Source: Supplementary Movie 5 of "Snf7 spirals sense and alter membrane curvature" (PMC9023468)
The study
The authors use high-speed atomic force microscopy (HS-AFM) to film purified budding yeast Snf7, the main ESCRT-III protein, which polymerises into spiral filaments on supported lipid bilayers (DOPC/DOPS 6:4). They vary the shape and stiffness of the support and the crowding of the protein. No cells are present.

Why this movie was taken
It follows one Snf7 spiral on a bilayer covering a rigid, undulated support (bumps about 150 nm apart; Snf7 added at about 3 µM). The spiral is "interstitial": centred in the concave area between four neighbouring bumps. There is no fluorescent marker; grey level reports surface height, presumably brighter for higher. Two panels show the same field: left, apparently the height image with the support's shape included; right, the image with the support's shape subtracted so that the protein is easier to see. The printed clock runs from 0 to 102 s, about 1 s per frame. Scale bar 50 nm.

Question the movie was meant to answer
How do the shape, size, position and turns of a spiral in a concave area compare from frame to frame, and is there any change over time?

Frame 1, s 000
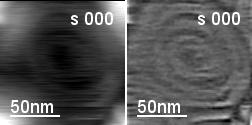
Snf7 has assembled into a spiral lying in the hollow between four bumps of the support. The surface rises toward the corners of the height image, and once that shape is subtracted, nested arcs surround a centre near the bottom of the hollow. The arcs span very roughly 90–100 nm, with several turns on the upper and lower sides. The flanks are faint, partly because line-by-line scanning favours edges parallel to the scan, so I cannot count turns or trace one continuous filament.

In cells, soluble Snf7 is autoinhibited until upstream ESCRTs nucleate it on membrane. Purified Snf7 at micromolar concentration can polymerise by itself on negatively charged bilayers, here supplied by DOPS. Other work indicates that the filament prefers a radius of about 25–30 nm, so tighter inner turns and wider outer turns should store elastic energy, like a flat spring. Vps4, the ATPase that remodels these filaments in cells, is not mentioned here, so any change would probably come from growth, sliding or strain relief.

Because the rigid support stops the polymer from reshaping the membrane, the experiment can ask how the polymer fits an imposed concavity. One frame cannot tell whether the spiral is growing, shifting or settled; the following frames test that.

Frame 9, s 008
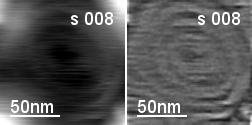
The Snf7 spiral stays in the hollow and keeps its overall form over these 8 s. Its outer arcs hold their places on the slopes beneath the surrounding bumps, including the curved band facing one bump, and I see no sustained gain of turns, widening or drift of the whole spiral. Contacts between neighbouring turns and with the DOPS-containing bilayer probably hold these outer turns, and the fixed hollow may help keep them centred.

The middle looks less constant: the innermost arcs change from a small rounded centre to short stripes, then to an oval low spot by 7–8 s. The changes go back and forth rather than in one direction, so they are not evidence of growth or tightening. The inner filament could be shifting by a few nanometres, since it has no turn inside it for support. However, each shape-subtracted frame averages about four successive scans, so line noise or any movement faster than about 4 s would look much the same. A spiral near mechanical balance fits, though 8 s is too short to exclude slow relaxation.

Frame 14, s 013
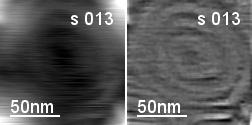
The Snf7 spiral still holds its place and overall extent in the hollow. The outer band curving beneath the neighbouring bump stays put, and I see no added turn or steady tightening. The low spot at the centre also persists from 8 to 13 s with only its outline flickering, so the innermost turn probably keeps a small opening there, as expected if a stiff filament resists bending more tightly.

Between the centre and the outer turns, a groove on the lower side, about 25–28 nm out, becomes darker and longer at 12–13 s. It is not new: a fainter groove has lain there since 0 s, and another lies about 23–25 nm above the centre. Low lines at similar distances on opposite sides are what the ordinary gap between the inner turn and the next one should look like. The turns may have moved apart slightly on the lower side, but a deeper line without a clear outward shift of the turns beside it fits better tip contact at edges parallel to the scan.

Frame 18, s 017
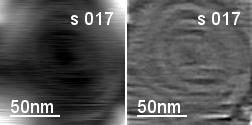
The Snf7 spiral keeps its centre, extent and outer arcs, so there is still no sign of added turns or tightening. The groove on its lower side is present throughout 13–17 s, going from a thin dark line to a shorter, broader one without steadily opening. A groove about 21–25 nm above the centre, already dark by 11–12 s, also stays.

The two lie roughly 25 nm to either side of the centre, so they probably mark the same gap between the inner turn and the next. Their agreement in radius is better evidence than persistence over these few seconds, because each shape-subtracted frame averages about four scans and neighbouring frames share most of their data. The flanks are too faint in single frames to follow the gap around, and the low centre only changes outline. The best reading remains a settled spiral; internal play of a nanometre or two is possible but not shown.

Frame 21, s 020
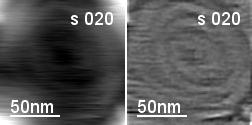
The Snf7 spiral stays settled in its hollow, with its centre, extent and outer arcs unchanged from 17 to 20 s. The gap below the centre fades from a sharp dark line at 17–18 s to a weak, broken band by 19–20 s, and its darkest part lies about 2 nm farther out. The gap above the centre also softens. Neighbouring turns may be shifting against each other by a nanometre or two, but a change that small in a faint line is no larger than the frame-to-frame scatter.

At the centre, the low spot becomes better defined at 19–20 s, with a short raised edge on one flank, possibly part of the innermost turn around a small opening. Because the centre sharpens while the gaps fade, a uniform loss of resolution is unlikely, though changing tip contact could still explain both. Small reversible adjustments within a held rim, or none at all, fit better than growth or progressive tightening.

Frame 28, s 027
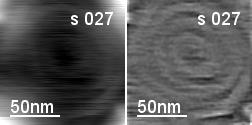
The Snf7 spiral remains settled in the hollow, with no sustained gain of turns, drift or tightening from 20 to 27 s. The gap below the centre, which had faded, returns at 22–24 s and is sharp again by 27 s, between about 25 and 29 nm out. A matching gap lies about 23–24 nm above the centre, with another near 40–42 nm, so raised turns and low gaps alternate every 14–17 nm. The lower groove is therefore probably the ordinary space between the inner turn and the next rather than a fault in packing. A simple spring model would have turns press together near the preferred radius; the gap seen there suggests that something, perhaps the lateral contacts themselves, sets a minimum spacing between turns.

The raised edge beside the centre is lost by 24 s, so its reading as part of the innermost turn is uncertain. Rounded arcs around the low centre are clearer at 25–27 s, and the inner edge of the outer band near the bump sharpens too, so better tip tracking is as likely as rearrangement.

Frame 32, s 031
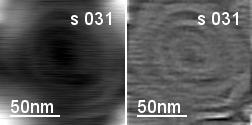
The Snf7 spiral stays settled, with no lasting change in centre, extent or arrangement of turns from 27 to 31 s. Its lower and upper sides vary in opposite ways. The gap about 25 nm below the centre loses its sharp edge by 28 s and stays shorter and weaker, while above the centre two gaps, roughly 27 and 41 nm out, and the turn between them become better defined by 30–31 s. A filament tightening or unwinding as a whole should move its arcs inward or outward, but these change mainly in contrast.

The upper gaps repeat at a step of about 14 nm, and the inner one has almost the same radius as the lower groove. That match favours one continuous gap between successive turns over a local dip in the support, although the height image is also low at the lower groove. The sharp line beneath the centre softens into a broad low spot, so the innermost turn probably still surrounds an opening, but its edge is unresolved. Slight filament motion or uneven tip tracking could explain these fluctuations.

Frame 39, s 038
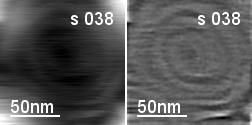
The Snf7 spiral keeps its extent and outer arcs from 31 to 38 s, but its inner part looks clearer from 36 s. The low centre, which appeared as separate short stripes at 32–34 s, becomes a smoother oval. A raised ridge stands out about 20 nm below it, on the inner side of the lower groove. A raised arc lies at about the same distance above the centre, so this ridge is probably the lower side of the inner turn. The groove just outside it curves around the centre, as a gap between the inner turn and the next should.

An inner turn riding slightly higher could also brighten the ridge. However, a ridge at this radius was traced in earlier frames, its three-frame stay adds little because each shape-subtracted frame averages about four scans, and faint arcs on the flanks become easier to follow at the same time. A change in tip contact is therefore the simpler explanation. No turn is clearly gained or lost, and the rim has not tightened.

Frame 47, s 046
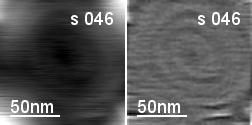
The Snf7 spiral keeps its centre and general extent from 38 to 46 s, and its turns become harder to resolve without visibly moving. The ridge about 20 nm below the centre, probably the lower side of the inner turn, stays through 41–42 s, then fades to a faint trace by about 44–45 s.

The outer band facing the neighbouring bump also blurs from about 42 s, losing roughly a third of its contrast, as do the flank arcs. The edge of the rigid bump weakens over the same seconds, and the bump cannot disassemble. Fading in the support, the outer turns and the inner turns together, with no arc moving in or out, points to poorer tip tracking rather than unwinding. In other work Snf7 filaments are stable without Vps4, so spontaneous loss would be surprising. The low centre persists, and a curved arc on its upper flank is still traceable at 46 s, consistent with an intact inner spiral.

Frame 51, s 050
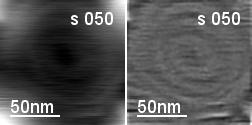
The Snf7 spiral is still present in its hollow, but its turns stay faint from 46 to 50 s. Nested arcs around the centre and along the flanks can be traced weakly at 48–50 s in the places they held before, and their layout does not change. Contrast over the spiral and in the outer band does not recover; it stays near its lowest so far. The edge of the rigid bump is also weaker than at the start, so a tip following the surface poorly explains the faintness better than loss of filament.

The gap about 25 nm below the centre stays in place. The low centre goes from a diffuse patch to short stripes at 50 s, repeating its earlier back-and-forth flicker without tightening.

Some outer arcs seem to run farther out along the low passage between two bumps, so my 90–100 nm estimate may be too small in that direction. These could be outer turns following the lower ground or part of a neighbouring polymer; nothing shows them growing.

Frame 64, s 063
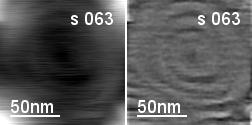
The Snf7 spiral remains settled from 50 to 63 s, and its inner structure shows better without moving. The gap below the centre stays weak until about 57 s, then darkens and is strong and broad by 60–63 s, about 24–26 nm out. The ridge on its inner side is clear from 53 s and softer by 63 s. It lies at the same radius as before, so it is probably the lower side of the inner turn, which the tip detects better at some times than others. The outer band and the edge of the rigid bump also gain contrast over this interval, so tip tracking is probably recovering.

By 61–63 s gaps also stand out above the centre, near 25 and 41 nm, and nested arcs are easier to follow around one flank. Low lines at similar radii on opposite sides fit boundaries between successive turns better than isolated dips in the support. The low centre still flickers between stripes and a rounded spot. No turn is visibly added and no arc moves steadily inward, so the filament probably stays near mechanical balance.

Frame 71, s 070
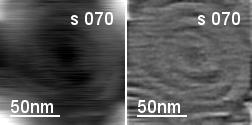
The Snf7 spiral stays settled from 63 to 70 s, but its central opening becomes better defined. The low centre was a faint spot roughly 10 nm across at 63–64 s; by 68 s it is a darker, rounded patch about 16–22 nm across, and it remains broad, though softer-edged, at 70 s. The innermost turn therefore probably surrounds a real opening, as expected if a stiff filament resists tighter bending.

The inner filament could have relaxed outward slightly or lost a few subunits from its end. Against a lasting change, the low centre was about as wide in the first seconds of the movie and near 27–30 s, the groove below the centre stays about 23–27 nm out, and no neighbouring arc clearly moves outward. Nested arcs around the centre also sharpen by 68 s, so better tip tracking more likely reveals an opening that was already there. The outer band beneath the bump holds its place within a few nanometres, and I see no added turn.

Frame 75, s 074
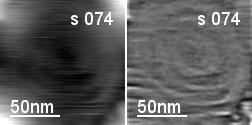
The Snf7 spiral remains settled from 70 to 74 s, and its central opening stays broad. The low centre becomes softer and grainier by 73–74 s but keeps much of its depth, so the innermost turn probably still surrounds a small opening; neither refilling by added subunits nor tightening is visible.

The lower groove narrows into a sharp line by 72–74 s, still about 22 nm out, and by 74 s raised arcs stand out beyond it, roughly 33 and 48 nm from the centre. They lie where arcs were already traceable, so they look like existing turns seen better, not new ones.

On the side facing the neighbouring bump, the outer band moves about 2–4 nm closer to the centre. This is not the spiral tightening: the edge of the rigid bump moves the same way by about 2 nm while the inner turns stay put. A solid support cannot creep toward the protein, so uneven scan drift is the likely cause, and the band probably keeps its contact with the slope.

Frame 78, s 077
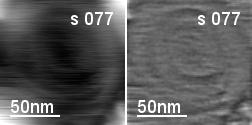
The Snf7 spiral is probably intact and unmoved from 74 to 77 s, although most of its turns become hard to resolve. The raised arcs beyond the lower groove, sharp at 74 s, weaken by 76 s and are only traces at 77 s, along with the outer arcs in the passage between bumps. The edge of the neighbouring bump also loses contrast in the shape-subtracted image, and that rigid support cannot disassemble. This is the strongest sign so far that such fading comes from poorer tip tracking rather than loss of filament.

The lower groove survives the blur as a short curved line about 22 nm out, bending around the centre. A standing boundary between turns therefore still fits, possibly deepened by the low ground seen there in the height image. An arc about 43 nm above the centre also becomes clearer at 76–77 s, where one was traced before. The central opening is no longer distinct in the subtracted image, although the height image stays low there, so its width cannot be judged. No turn visibly shifts inward or outward.

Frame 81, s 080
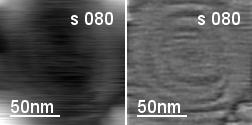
The Snf7 spiral comes through the blur intact: its turns reappear where they were, without a visible change in size or centre. The outer band beneath the neighbouring bump regains a sharp inner edge by 79–80 s, about 45 nm from the centre. By 80 s, arcs above the centre stand out near 20 and 44 nm, and nested curves can be followed around the flank away from that bump. The edge of the rigid bump sharpens too, so better tip tracking explains this more simply than filament regrowth.

The lower groove changes from a thin line with a raised inner edge at 78 s to a broader, softer trough by 79–80 s, still roughly 20–24 nm out. Neighbouring turns might have separated slightly, but the trough has broadened and narrowed before, so this is not lasting rearrangement. At the centre, only faint curves surround a poorly defined spot, leaving the opening's width unresolved. A settled spiral held by its turns and the fixed hollow remains the best reading.

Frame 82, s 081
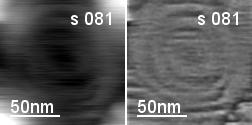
The Snf7 spiral does not visibly change from 80 to 81 s. In the shape-subtracted image, the arcs near 20 and 44 nm above the centre, the trough about 23 nm below it and the outer band beneath the neighbouring bump all stay in place. No turn is gained, and the rim neither tightens nor spreads. At the centre, short stripes are slightly clearer, but this is within the earlier flicker and leaves the opening unresolved. The constancy is weak evidence here, because each shape-subtracted frame averages about four scans and these two share three of them.

The height image changes much more, because it shows single scans: at 80 s the hollow looks flat and the low ground at one flank lies about 15 nm from its place at 79 s, and at 81 s the earlier layout is back. A solid support cannot reshape and recover in 2 s, so the 80 s scan was levelled or tracked badly. Low patches in single height images are therefore poor evidence for a dip under the lower groove or for a wider central opening.

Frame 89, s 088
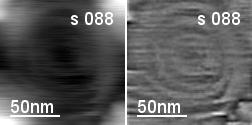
The Snf7 spiral stays settled from 81 to 88 s, and its layout becomes easier to read as flank turns emerge. By 83–84 s several nested arcs curve along the flank away from the neighbouring bump, and by 86–88 s rounded inner loops can be followed partway along both flanks. The arc about 19 nm above the centre and the ridge about 20 nm below it, distinct again from 86 s, lie at similar radii, so they may belong to the same turn or successive ones. This strengthens the reading of the lower groove, still about 24 nm out, as a boundary between turns.

Other work puts the preferred radius near 25–30 nm, so turns inside the groove would be somewhat overbent, yet none visibly relaxes outward. Lateral contacts and membrane binding probably hold them. The outer band keeps its place, so the emerging arcs are more likely existing filament tracked better than growth. I still cannot count turns or distinguish one continuous spiral from closed rings, and the central opening remains unresolved.

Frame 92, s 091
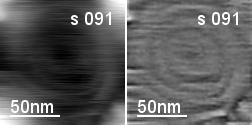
The Snf7 spiral stays settled from 88 to 91 s, and its inner turns now read more convincingly as one nested set. By 90–91 s, smooth faint arcs surround a compact low spot at the centre. The lower groove, still about 22–25 nm out, lengthens into a curve that can be followed faintly up the flank away from the neighbouring bump, at a slightly larger radius. This supports a boundary between turns that runs partway around the spiral rather than an isolated dip, though the link is too weak to show a closed ring or a single continuous filament.

The low spot, roughly 15 nm by 6 nm, is smaller than the broad patch at 68 s, so it gives no support to lasting widening. It could be a narrow opening inside the innermost turn, but the scan blurs its edges. The ridge above the groove softens while the outer band beneath the bump holds its place, so changing tip contact explains the differences better than sliding, growth or relaxation of the filament.

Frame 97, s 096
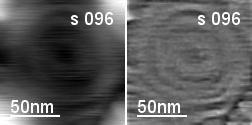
The Snf7 spiral stays settled from 91 to 96 s, and its nested layout is now among the clearest in the movie. By 95–96 s, arcs on the upper and lower sides bend into both flanks, with low boundaries about 25 nm above and below the centre and outer arcs near 43–45 nm on both sides. Such matched spacing fits successive turns of one compact polymer and makes a one-sided dip in the support less likely, though a spiral and closed rings still look alike here.

Toward the neighbouring bump, a short gap inside the outer band, sharp at 92–94 s, softens by 95–96 s into smoother arcs without displacing the band. Outer turns may pack slightly closer there, but changing tip contact is simpler. Faint arcs about 60 nm out toward the lower flank suggest that my 90–100 nm extent omitted outer turns, rather than that the filament grew. The small central low spot only flickers.

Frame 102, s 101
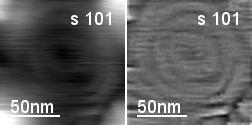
The Snf7 spiral stays settled from 96 to 101 s, and more of its turns can be followed around the flanks. A faint low line appears from 99 s about 23 nm from the centre, on the flank where only fragments were traced before. It lies at nearly the same radius as the lower groove, which itself softens into broad streaks. This supports a gap between turns running much of the way around the spiral, though not a proven closed ring or continuous filament.

The gap inside the outer band facing the neighbouring bump returns by 98 s and lengthens up the flank by 100–101 s, roughly 40–48 nm out depending on direction. Its softening at 96 s therefore was not lasting closer packing. It lies about one turn spacing beyond the inner gap, or slightly more, so it is probably the next ordinary boundary between turns. Outer turns could be separating slightly, but the band moves no more than a nanometre or two, so better tracking of an existing boundary is more likely. The centre only flickers. No turn is visibly gained and none tightens, consistent with a spiral near mechanical balance or held by its contacts.

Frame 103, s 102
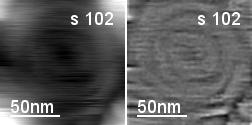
The Snf7 spiral does not visibly change in this last second. The low line on one flank, about 25 nm from the centre, persists as a broken trace, and the groove below the centre stays at nearly the same radius, so a gap between turns running partway around the spiral or farther remains the best reading. The gap inside the outer band facing the neighbouring bump also stays in place, without widening. At the centre, the low spot splits into two short stripes, a change no larger than its earlier flicker.

The spiral therefore ends with the size it had at the start: the first gap is about 50–52 nm across from upper to lower side, and the turn outside it about 65 nm, as in the first seconds. The outer band facing the bump lies about 5 nm closer to the centre than at 0 s, but the bump edge moved in with it, so this is probably uneven scan drift and not tightening. Stability over 102 s does not reveal its cause: filament stresses may balance, or contacts between turns and with the membrane may hold strained turns in place. Growth may have stopped earlier, perhaps because the rising slopes or neighbouring polymer limit the outer end, but neither filament end is resolved here.

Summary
Snf7 polymerises on negatively charged membrane into a flat spiral. Other work indicates that inner turns are bent more tightly than the filament prefers and outer turns less, so the spiral can store strain like a spring. Here the spiral is already assembled in the hollow between bumps at 0 s and keeps its centre and turn radii through 102 s. Raised turns alternate with low gaps; the gap about 25 nm below the centre fades and returns (sharp at 27 s, broad at 63 s) and matches a gap at the same radius above. Contrast falls from about 38 s to a low near 44–52 s and again at 77–79 s, then recovers with the same pattern; the rigid bump fades at the same times, so poorer tip tracking is likelier than disassembly. From about 66 to 78 s the bump edge and the outer band facing it move about 5 nm toward the centre together, probably uneven scan drift. With no lasting change in the filament seen, the spiral is probably near mechanical balance, or contacts between turns and with the membrane hold it. The movie cannot separate these.

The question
The movie answers most of it. Position: the spiral stays centred in the hollow, drifting only about 2 nm, in the same direction as the support. Shape: rounded nested turns persist, best seen at 83–102 s. Size: averaged over 12 s at a time, the first gap measures 50–52 nm from upper to lower side throughout, and the next turn 64–68 nm. Side to side the spiral looks several nanometres narrower at the end, but the bump on that side has moved in too. Turns: averaged over the movie, three turns lie above the centre, about 19, 33 and 48 nm out, and up to four below; only two are resolved toward the bump. The traced width is at least 95 nm, and up to about 120 nm if arcs 60 nm out belong to this spiral. No turn is visibly gained or lost. Spiral and closed rings still look alike. Each shape-subtracted frame averages about four scans, so single-frame differences mostly follow image quality, and motion faster than about 4 s would be missed.

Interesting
First, the turns stay about 14–15 nm apart above the centre, even near the reported preferred radius, where a simple spring would press them together. Lateral contacts may set a minimum spacing. I am fairly confident in the spacing, less in its cause. Comparing spacing at different Snf7 concentrations, or with lateral contacts weakened by mutation, would test it.

Second, the centre stays low in every 12 s average, as an opening about 14–20 nm wide that the stiff filament probably cannot fill. Confidence in the opening is moderate to high. A short ridge projecting into it from one flank recurs in averages and may be the filament's inner end, which would favour a spiral over rings; confidence in that is low. Slower, finer scans would help.

Third, the turns are spaced unevenly around the hollow: about 15 nm apart on the upper side, 6–13 nm on the lower side and about 23 nm toward the bump, where a turn may be unresolved. The slope or neighbouring polymer may squeeze or spread the outer turns. Confidence is low to moderate. Imaging the same spiral with the scan direction rotated, and many hollows with different bump spacings, could distinguish this from scan distortion.

